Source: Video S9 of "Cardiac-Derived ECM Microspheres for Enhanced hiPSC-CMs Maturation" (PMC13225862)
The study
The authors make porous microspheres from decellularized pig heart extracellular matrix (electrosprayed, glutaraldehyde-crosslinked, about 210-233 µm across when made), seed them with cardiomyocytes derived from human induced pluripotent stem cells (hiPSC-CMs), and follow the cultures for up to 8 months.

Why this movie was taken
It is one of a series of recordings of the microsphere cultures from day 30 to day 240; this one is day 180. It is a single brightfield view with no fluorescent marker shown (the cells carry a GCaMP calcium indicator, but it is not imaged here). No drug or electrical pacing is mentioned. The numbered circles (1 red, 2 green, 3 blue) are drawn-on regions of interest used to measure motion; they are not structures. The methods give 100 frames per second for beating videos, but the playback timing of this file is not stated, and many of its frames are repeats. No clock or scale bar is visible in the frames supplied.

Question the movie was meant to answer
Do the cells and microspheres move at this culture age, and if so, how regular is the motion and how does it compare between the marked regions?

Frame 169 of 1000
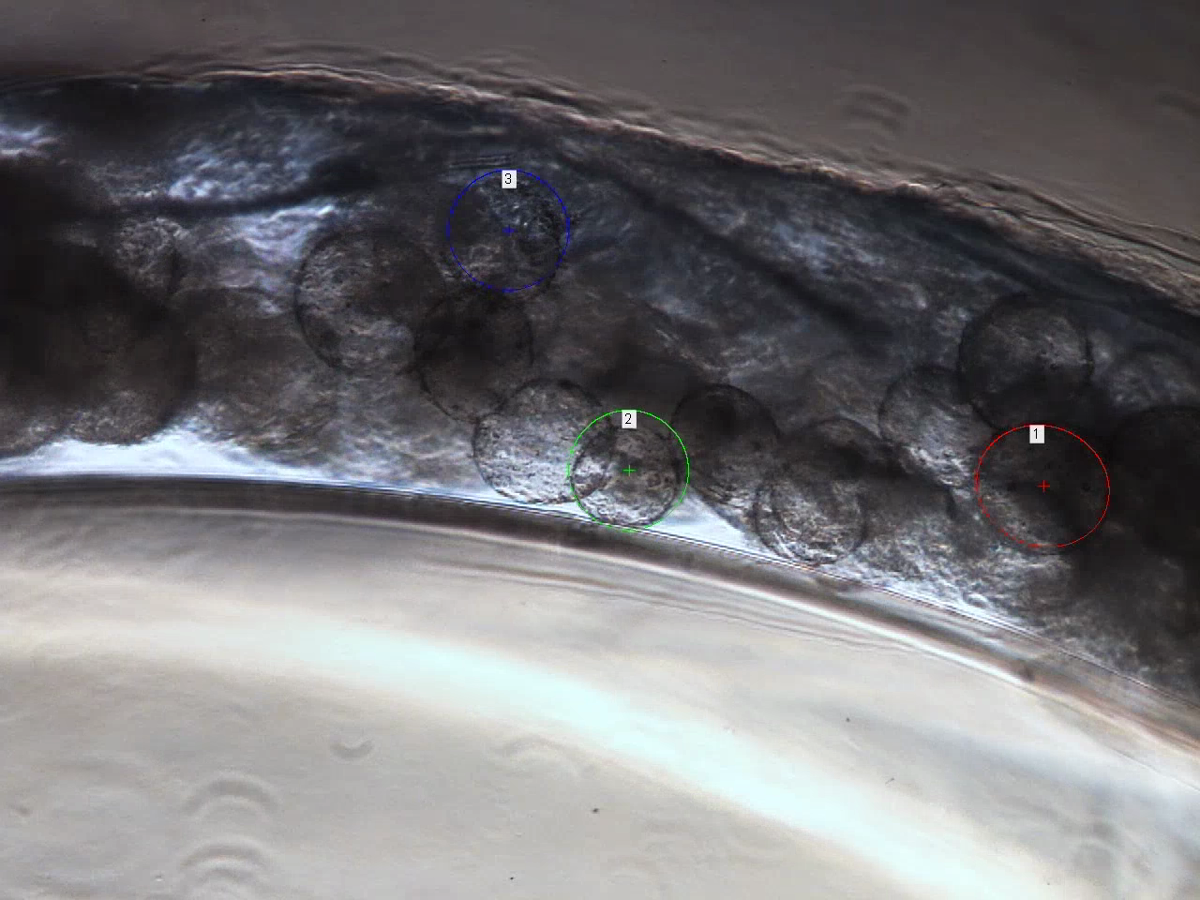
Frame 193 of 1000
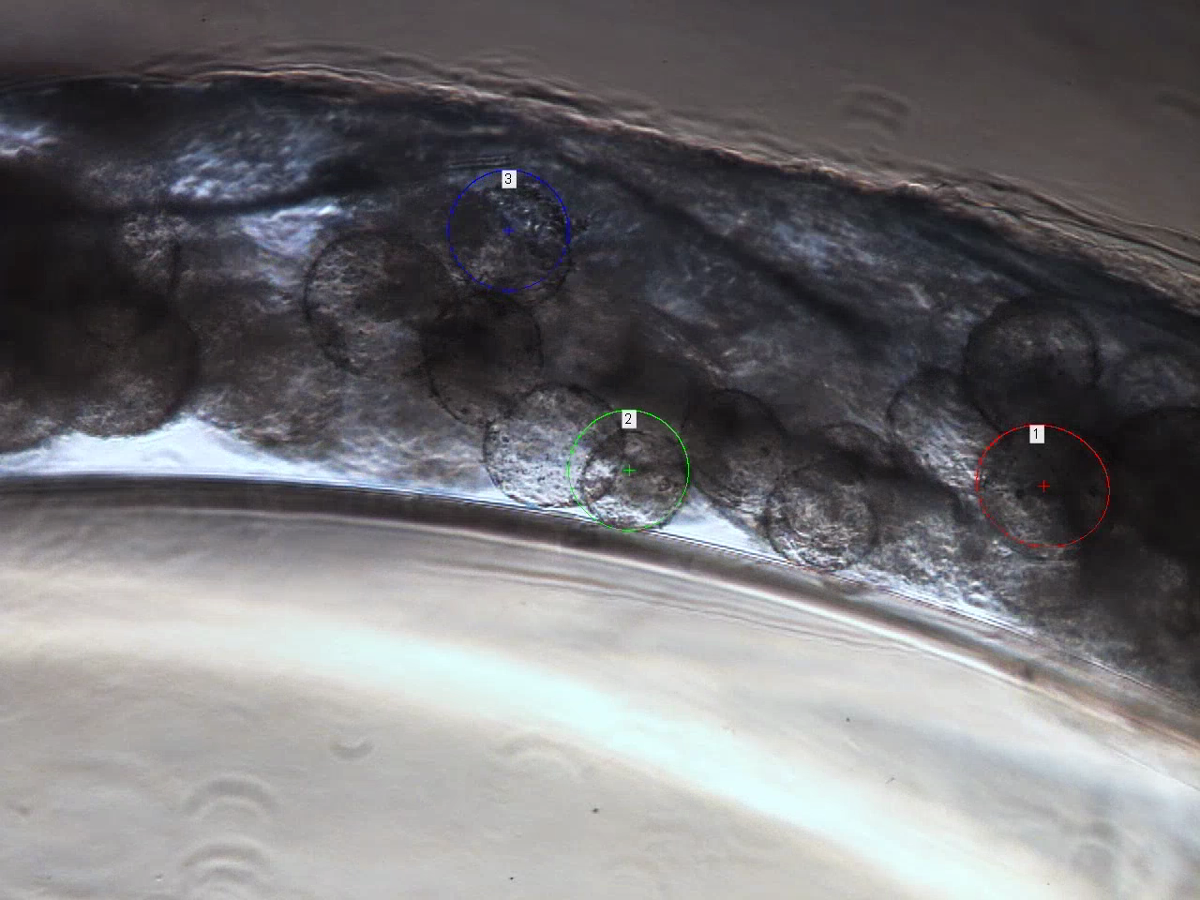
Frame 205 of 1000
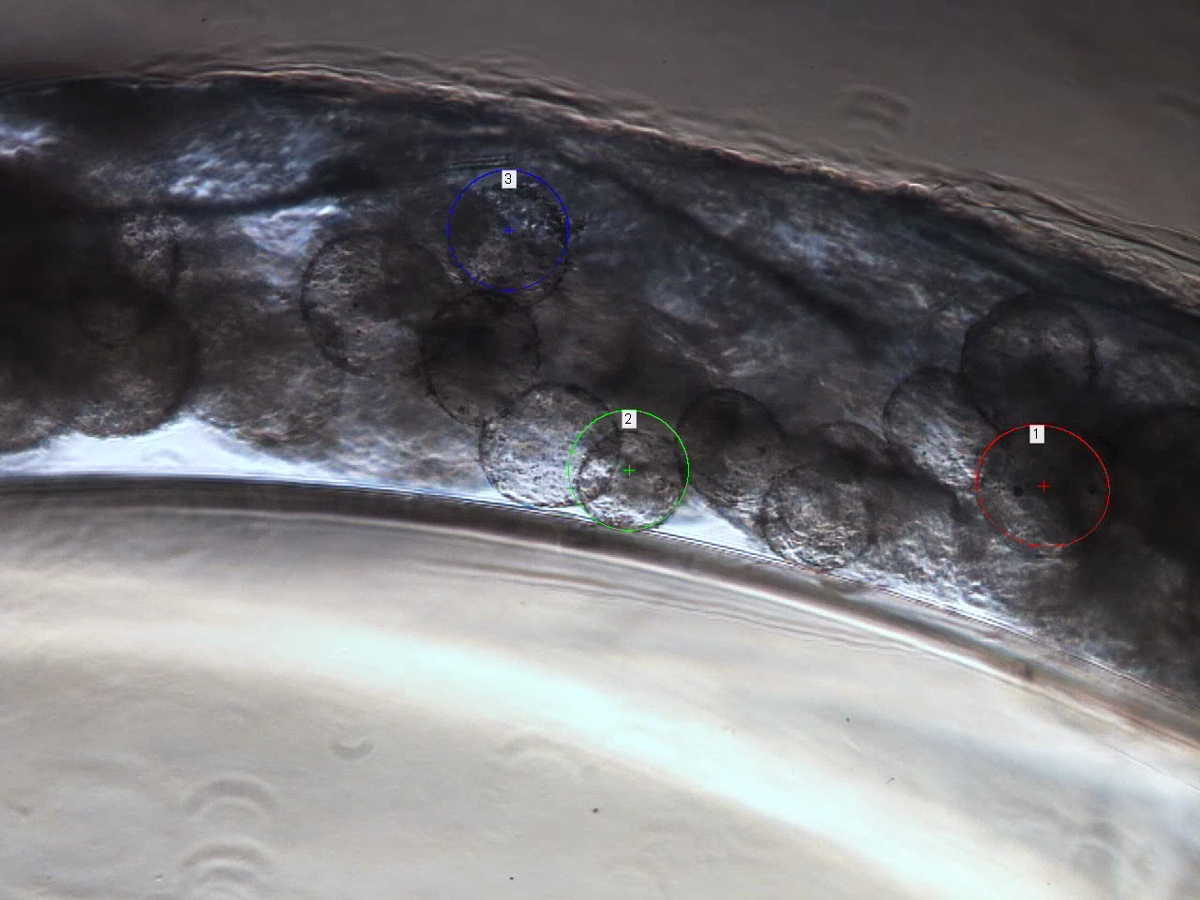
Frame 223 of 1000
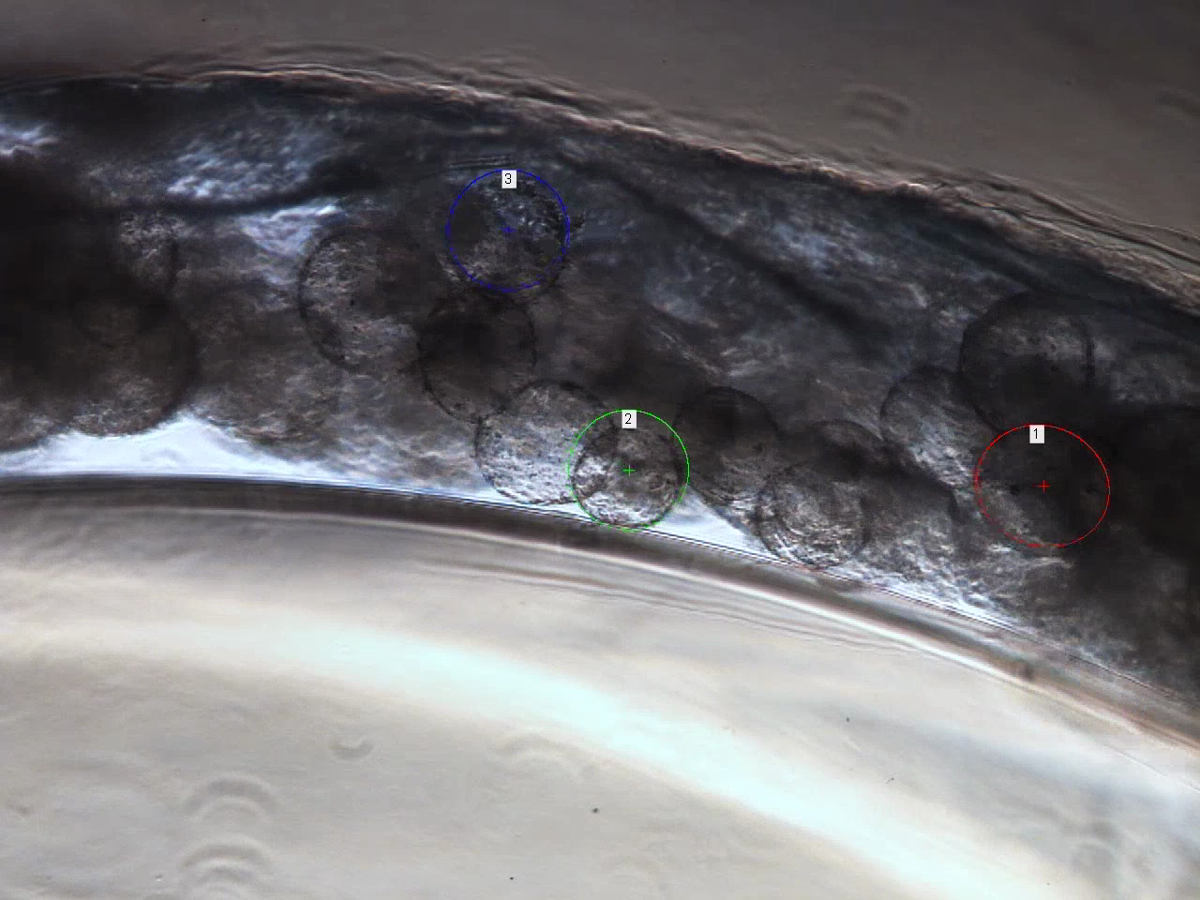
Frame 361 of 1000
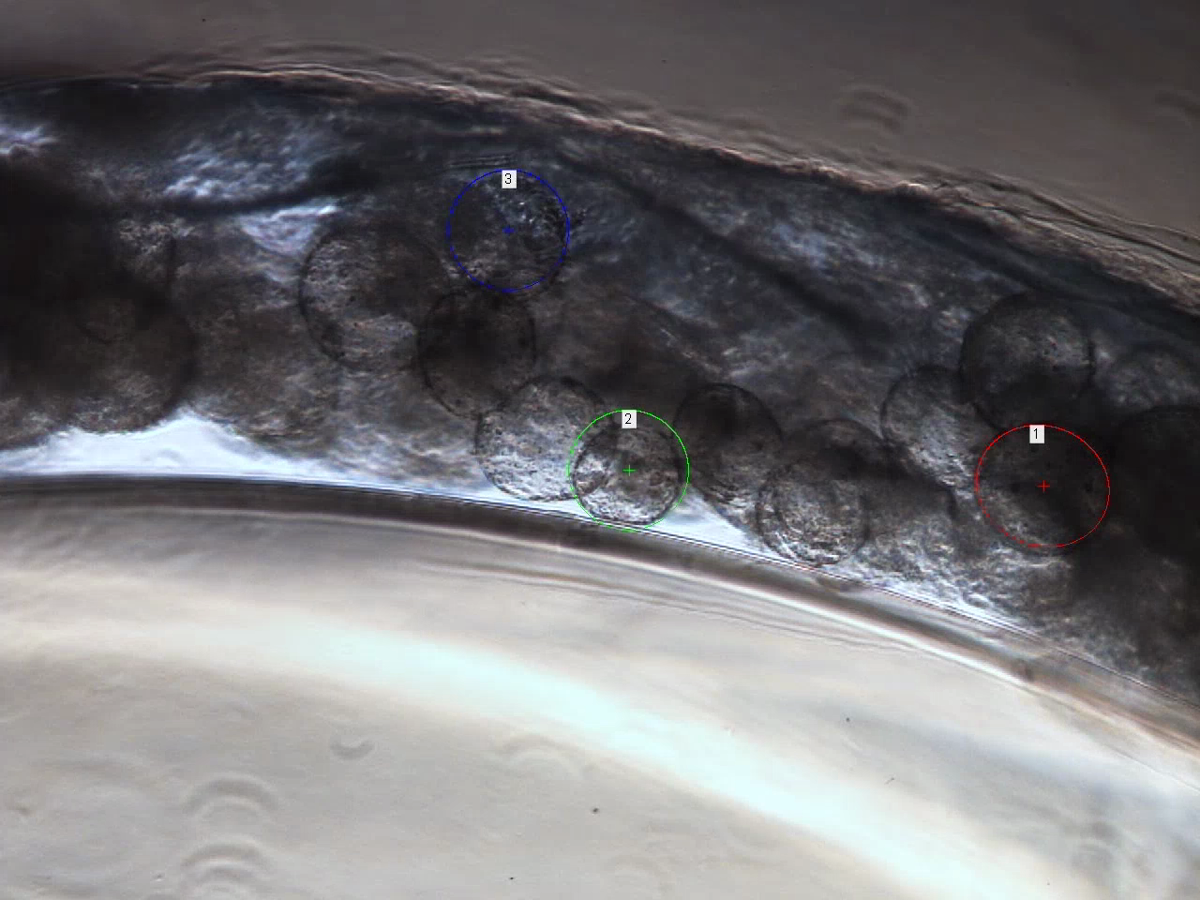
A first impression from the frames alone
Each beat has two opposed phases, and the second moves regions 1 and 2 several times farther than the first. Frames show the same sequence three times. The far end is pulled toward the smooth edge and the sphere beside region 3 moves away from region 1. About 36-38 file frames after onset (near frames 185, 463 and 757) the band jumps the other way, well past rest. Regions 1 and 2 moved about 1-2% of a sphere's width or less in the pull, but about 6-7% in the jump. Passive recoil should not exceed the strain put in, so the inference is a second, later contraction at or beyond the region 1 end. A fixed delay between two muscle masses in one fused tissue could mean slow conduction through a narrow bridge, or one mass triggering the other. Alternatives are simultaneous excitation with different contraction kinetics, or far-end muscle that stops resisting a longer-lasting pull from the other end.

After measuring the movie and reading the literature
Two ends of heart tissue move in turn
In one strip of lab-grown human heart tissue, in three of three beats, the far-left end moved first and dragged the middle one way, and about a third of a second later tissue near the other end appeared to shorten and carried the middle back beyond where it started, although the paper calls the beating synchronized.

The strip of spheres and muscle in this day 180 movie does not move as one unit. In three of three beats, in one field, the far-left end moves first (frames 149, 425, 721) by about 10-11 px; region 3 follows, region 2 moves 1-3 px and tissue by region 1 0-2 px. About 36-38 file frames later (185, 463, 757) the band goes the other way, well past rest: region 2 by 8.2-8.7 px, region 1 by about 7 px, 6-7% of a sphere. Dust stays within 0.2 px. Raw brightness gives the same order.

Is the second phase recoil? Segment lengths, now measured in all three beats, say no. At the jump every tested segment at region 1 falls below rest length: 0.8-1.2% where texture is good, 3-4% towards the dark right margin, where tracking is weaker. The right margin was still in the first phase. A left-hand segment is stretched about 2.5% at the same moment. Delayed active shortening at the region 1 end is the best reading (about 75%).

Several results limit this. Left-end shortening along the band was not shown: one left segment lengthens slightly in phase 1, so that end is only seen to move first, mainly across the band. Left release coincides with the jump. Right-end segments were scarcely stretched beforehand, which gives a stretch trigger little support. Calcium time-to-peak in 8-month cultures is about 0.35 s (Fig 5G), close to the delay, so slower kinetics remains a real rival, as does muscle outside the frame. No calcium, voltage or cutting test exists here; cause is untested.

Timing is coarse: the picture refreshes about every 12 file frames, so the lag is three images. Beats about 3 s apart in Fig 6A put it near 0.37 +/- 0.12 s, inferred.

None of five other movies shows a strong overshooting two-phase beat. S7, S8 and S10 are mostly one motion component; S7 has a weaker two-step beat; S6 and S11 could not be judged.

The paper calls the contractions synchronized. Fig 6A plots brightness over 300 s and Methods count peaks, so neither delay nor opposed phases are reported.

The kind of event is known. The nearest paper opened maps a stepwise 102 ms delay across fused cardiac spheroids; early-activated heart wall is stretched by late-activated wall. What is left is one clear mechanical case in a long-term microsphere culture, useful as a caution about brightness traces. Simultaneous calcium and wide-field motion at full camera rate would test it.

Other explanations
1. Passive elastic overshoot (~5%). Against, 3 of 3 beats: right-end segments below rest length; region 2 displaced 3-7x farther than in the pull.
2. Simultaneous excitation with slower right-end kinetics (~15-20%). For: calcium time-to-peak ~0.35 s in this system (Fig 5G). Against: right margin still for ~36 frames, then large motion within one image; coarse sampling prevents exclusion.
3. Right end pulling throughout, revealed by left release (~5%). For: release coincides with the jump. Against: right-end segments are near rest or slightly longer just before it, except one early -0.4/-0.3/-0.1 px change in 930-R1.
4. Muscle beyond the right frame edge pulls the band (~10-15%), or muscle beyond the left edge makes phase 1. Partly against the first: displacement falls inside the frame and the lower right margin moves slightly left (-1.1 to -1.9 px at (1135,650)), but that patch overlaps the optical rim.
5. Independent pacemakers. Disfavoured by delays of 36, 38, 36 frames against intervals of 276-296, but only three beats.
6. Drift, focus, splice, repeated frames. Rejected by still background; repeats limit timing only.

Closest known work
Nearest: PMC5929561 (opened). Fused cardiac spheroids conduct with 5.9 ms delay across a myocyte spheroid and 102 ms, stepwise, across a fibroblast spheroid. Same: one beat crossing fused units with a local step delay. Differs: voltage maps of constructs recorded within hours of fusion, no opposed mechanical phases. Left as new here: only a mechanical instance, with a longer (~0.37 s, inferred) lag and overshoot, in one 180-day matrix-microsphere culture.
PMC10716988 (opened): early-activated ventricular wall shortens, then is stretched by late-activated wall. Same mechanics; patients and model.
PMC7511828 (opened): hiPSC-CM sheets start contracting at multiple sites, order need not follow excitation, centre may be passively stretched. Monolayer.
PMC6895104 (opened): image-correlation maps of timing between contraction origins.
PMC3123623 (opened): two fibroblasts between myocytes slow spread to 0.016 m/s; possible mechanism only.
PMC7070090, PMC7031392: openings only, waves in hiPSC tissue rings.

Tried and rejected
First tracker failed its synthetic test; discarded. A check returned nothing; rerun lighter. Shortening of 17 px between sphere 812 and the rim not used: the rim is an elongated optical edge. Zero motion of 'up1 sph' is the fixed label inside the patch. Patch centred on sphere 1 mis-tracked. Opposed-motion index in S6 and S11 not used. Double-counted beating rate considered, not established. Phase 1 as measured local shortening of the left end: not supported by segment lengths, so dropped to 'moves first'.

